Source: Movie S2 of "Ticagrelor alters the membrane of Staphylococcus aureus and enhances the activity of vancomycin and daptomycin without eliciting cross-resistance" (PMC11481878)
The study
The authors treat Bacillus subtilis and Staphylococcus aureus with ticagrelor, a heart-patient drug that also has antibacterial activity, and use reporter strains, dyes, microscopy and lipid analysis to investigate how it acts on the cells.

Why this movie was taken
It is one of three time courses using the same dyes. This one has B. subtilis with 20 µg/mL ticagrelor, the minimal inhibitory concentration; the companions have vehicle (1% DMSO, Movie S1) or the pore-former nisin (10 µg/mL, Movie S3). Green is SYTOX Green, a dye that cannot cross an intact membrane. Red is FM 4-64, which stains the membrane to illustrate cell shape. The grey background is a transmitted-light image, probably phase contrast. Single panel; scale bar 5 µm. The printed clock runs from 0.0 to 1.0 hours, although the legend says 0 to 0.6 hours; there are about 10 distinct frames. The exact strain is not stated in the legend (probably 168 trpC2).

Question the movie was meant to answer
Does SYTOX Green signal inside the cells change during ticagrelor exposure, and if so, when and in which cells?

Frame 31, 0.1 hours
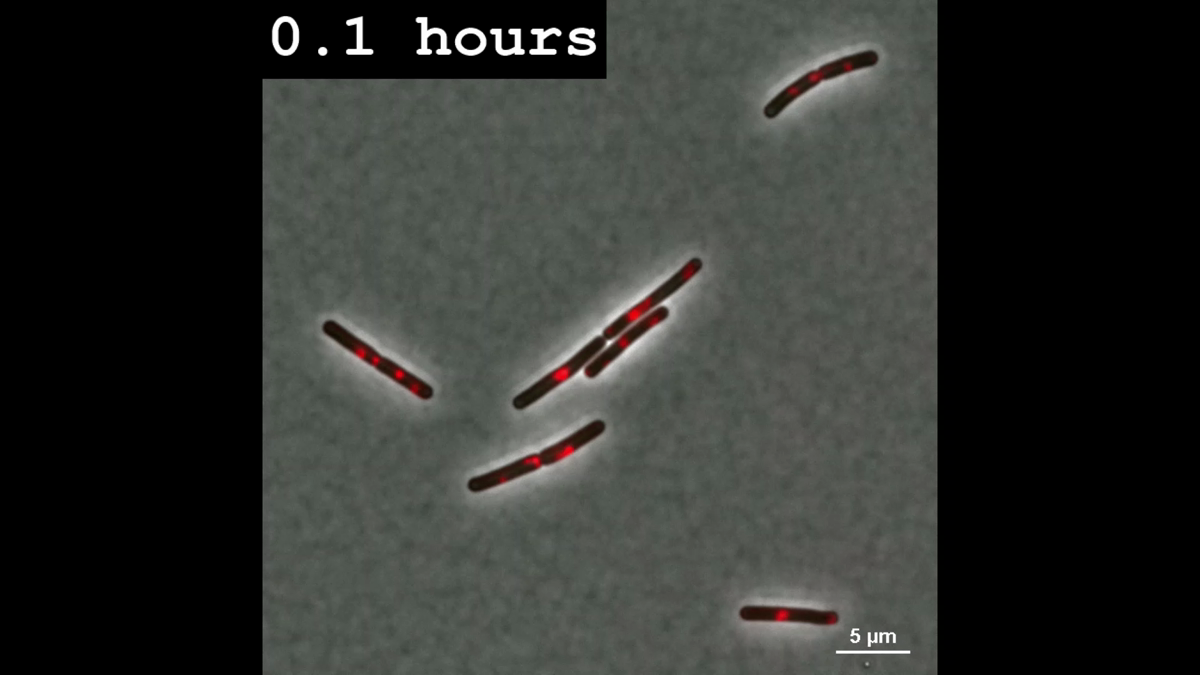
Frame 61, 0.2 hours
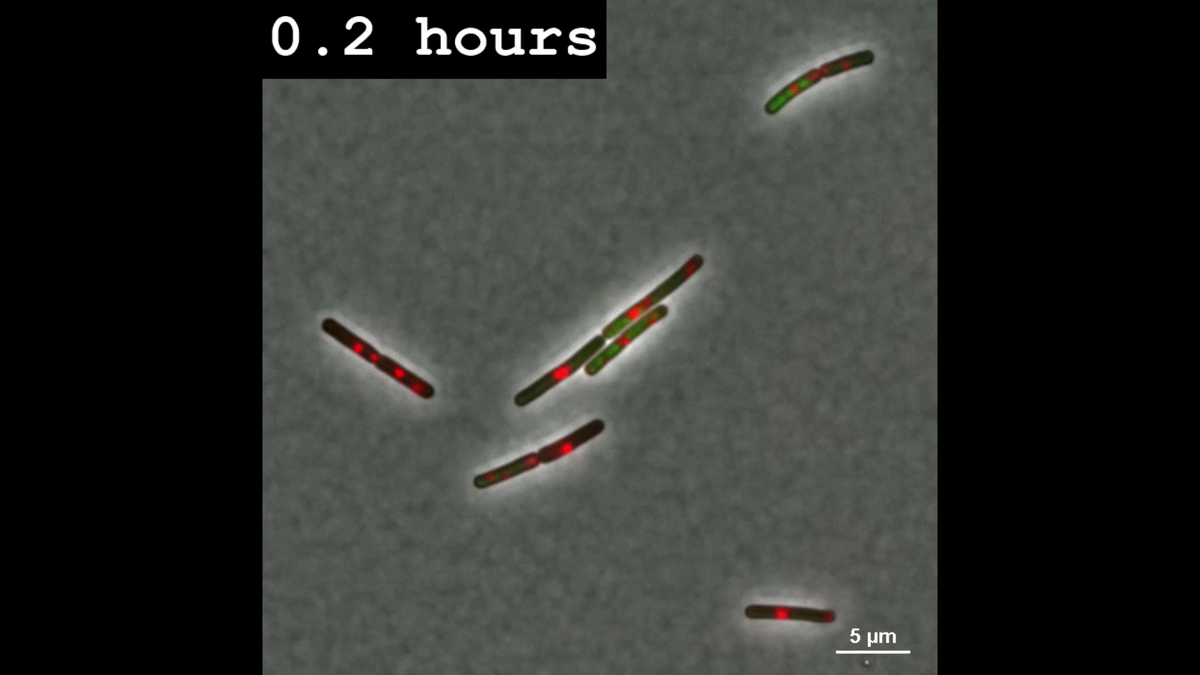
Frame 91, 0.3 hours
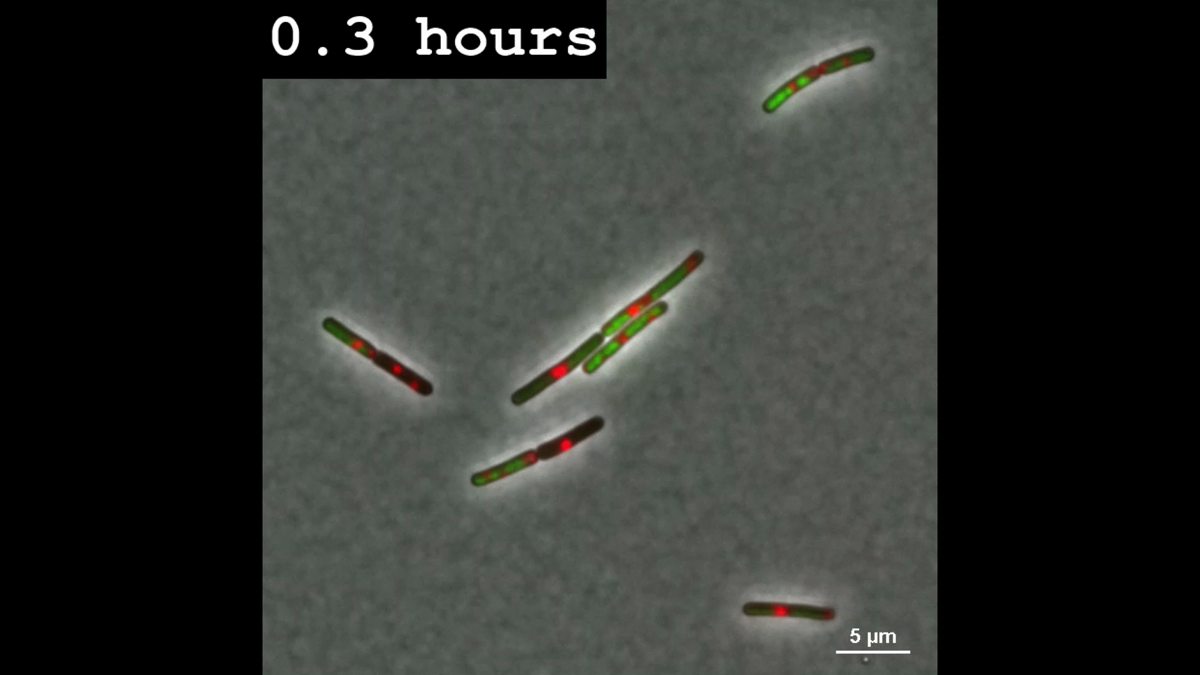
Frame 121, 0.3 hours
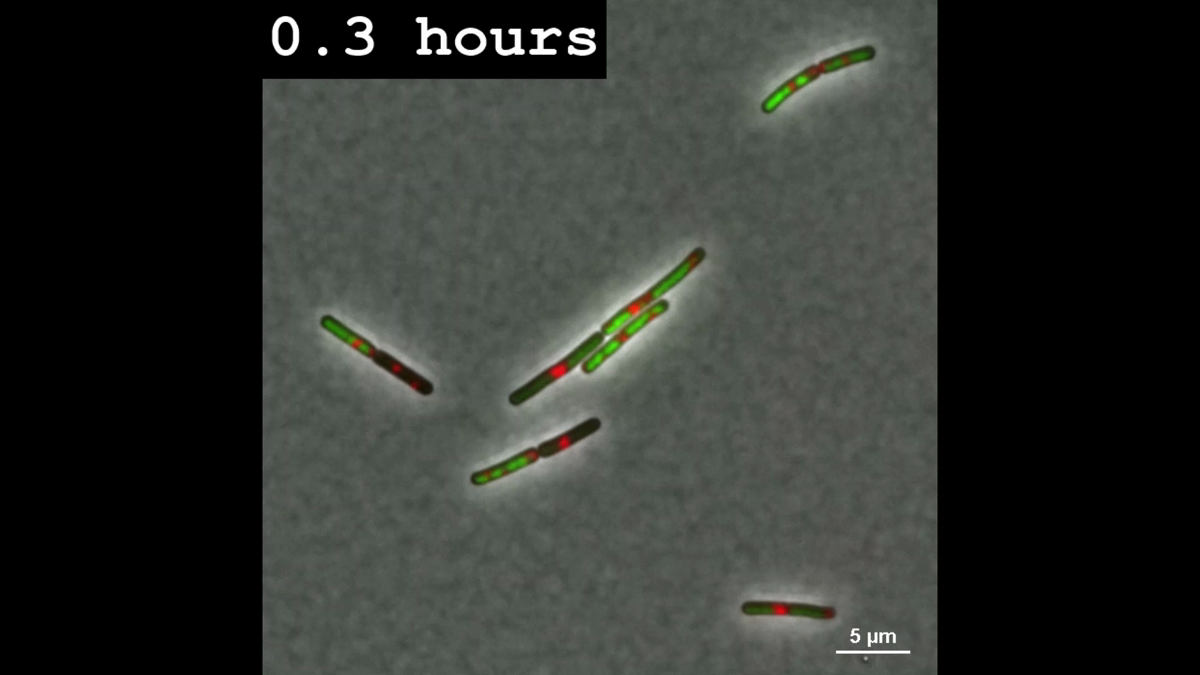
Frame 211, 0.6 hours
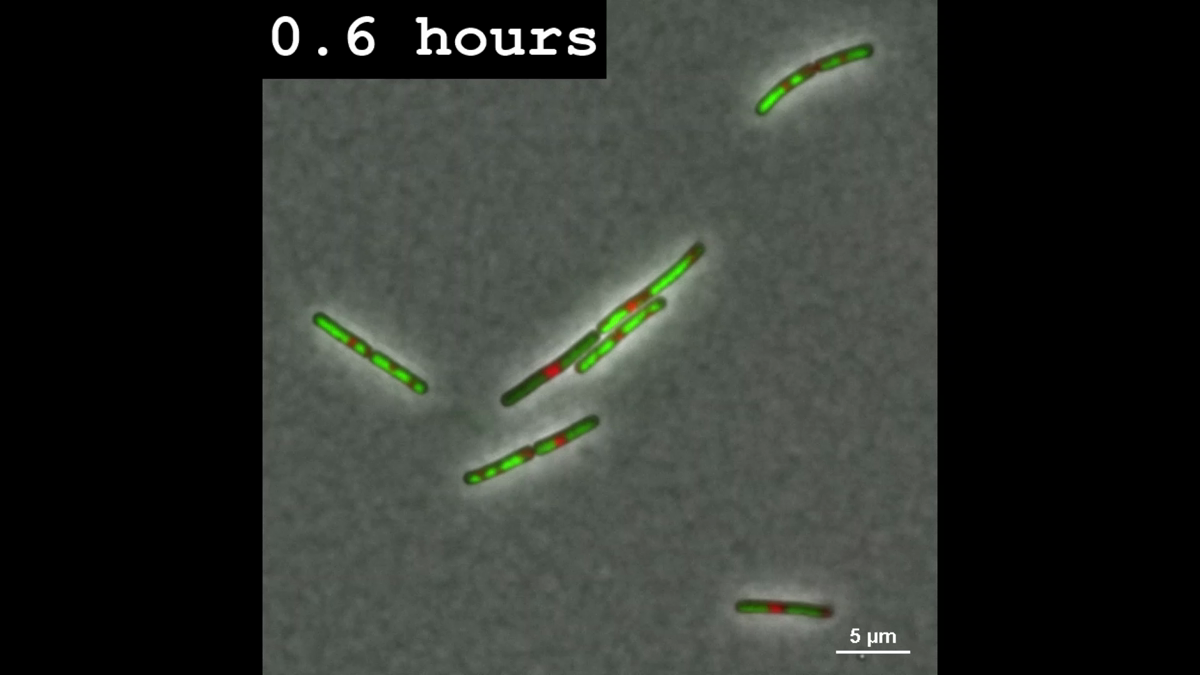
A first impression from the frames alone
Joined sisters lose their barrier at very different times. Seen: in the lower pair one sister contains SYTOX by 0.2 hours while its partner is dark until about the second 0.3-hour frame. In the left pair one sister leaks by the first 0.3-hour frame and the other stays dark until about 0.5 hours. Sisters share medium, dye, drug exposure and recent history. Known: a completed septum separates cytoplasms. Inference: local drug supply is an unlikely cause. Compartment-specific state (lipid content, membrane potential, efflux, division stage, pole age) or a stochastic threshold event probably sets the time of failure.

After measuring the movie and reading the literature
Joined sister bacteria leak at different times
In two of four joined pairs of bacteria on a drug-containing pad, one partner let in a dye about a quarter of an hour before the other, with the divide at the wall between them; why one partner failed later was not tested.

Bacillus subtilis grows as chains of cells separated by complete cross-walls. Do two cells still joined at such a wall lose their membrane barrier together under ticagrelor? Here, two of four pairs did not. What made one partner later was not tested, and cannot be from this file.

The movie holds twelve real images, about six minutes apart by the Methods. In the left pair one sister takes up SYTOX about 2.8 intervals before its partner; in the lower pair the gap is 2.3. Both gaps survive thresholds from 15 to 50 and a half-maximum measure. The other two pairs start within one interval and differ mainly in rate. An undivided rod rises as one by half-maximum, although high absolute thresholds split it falsely, so those should not be used.

The transmitted-light image gives partial independent support. The two early sisters turn clearly paler as dye enters, and their partners do not. The late sisters pale only weakly, the middle pair is uninformative, and many cells pale at the same image, so this clock is imperfect.

Uneven drug supply is unlikely but not excluded. Both late sisters carried strong FM 4-64 patches, the paper's own sign of ticagrelor action, well before leaking. Against a simple rule, patches were no brighter in the later sister of the other two pairs, and some were present from the first image.

With four pairs the mean sister gap (1.54 intervals) equals random pairing (1.47). Sisters look neither more nor less alike than strangers, and so few pairs could not tell. Chance at a borderline dose is enough; pole age, potential, lipid content and efflux remain guesses.

The vehicle movie shows no uptake. The nisin movie shows a few green stretches in its first image and uniform staining one image later, so a brief mosaic is not special to ticagrelor.

The paper prints the pattern: Figure 3G has a chain stained positive, negative, positive, and Figure S4D shows this very field with the left pair half green. The text I found gives only percentages and averages. Variable permeabilisation time among single bacteria is known for LL37 in E. coli, other peptides and photodynamic killing. What remains new is a small measured case: joined B. subtilis sisters under ticagrelor, two of four pairs.

Verdict: observation confirmed, cause unknown, modest interest. Timing many sister pairs against random pairs would decide.

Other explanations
1. Local drug or contact with the pad differs (about 15%). For: 1 µl was spotted on the pad, so contact may vary. Against: drug and dye are within the pad, partners are within a few µm, patches appear before leak in both late sisters. The side that leaks first differs (left-hand end in three pairs, right-hand in one). No drug measurement exists.
2. Dye-only effect such as unequal uptake or DNA content (about 3%). Against: phase paling in both early sisters. Weakened by the faint paling in late sisters.
3. Incomplete septum with a slow front in one cell (about 1%). Against: sharp standing edge at a constriction.
4. Display, focus or repeated frames (about 1%). Sisters share each image; background constant.
5. Systematic sister asymmetry, e.g. pole age (a version of the leading explanation): cannot tell; the gap is not larger than random pairing (P = 0.76).

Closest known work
Nearest opened: PMC6298785 (keyword passages). LL37 enters single E. coli cells at different times, dependent on cell age and cycle stage. Same: timing spread of a membrane-active agent among single cells. Differs: peptide, Gram-negative, no joined-sister comparison in the passages read.
PMC13420454 (keyword passages): considerable cell-to-cell variability in permeabilisation time in E. coli, often larger at 1x MIC. No sister analysis in passages read.
PMC13628624 (keyword passages): agarose-pad PI entry times in E. coli and S. aureus under photodynamic treatment. No sister pairs in passages read.
PMC11774018 (keyword passages): LL37 on non-growing E. coli, slower action.
Not opened (titles and openings only): PMC8372035 and PMC10333910, single-cell beta-lactam lysis; PMC6137065, old/new-pole asymmetry.
From memory, untested: Weisshaar-group work on LL-37 and single bacteria; not found by my searches.
Left as new: only the measured gap between joined B. subtilis sisters under ticagrelor, in 2 of 4 pairs.

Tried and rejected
Repeated or spliced frames, changing background and one shared cytoplasm do not explain the two gaps. Threshold choice does not either (15-50), but high absolute thresholds create false gaps in the undivided rod. FM patch brightness as a marker of which sister leaks first or last: no consistent relation (late brighter in 2 pairs, early brighter in 1, equal in 1). Phase paling as an independent clock: works for the two early sisters, weak for the late ones, fails for the middle pair. Sister vs random pairing: no difference, underpowered. Ten literature searches found no paper on joined Gram-positive sisters leaking at different times; they match titles and abstracts of open papers only.

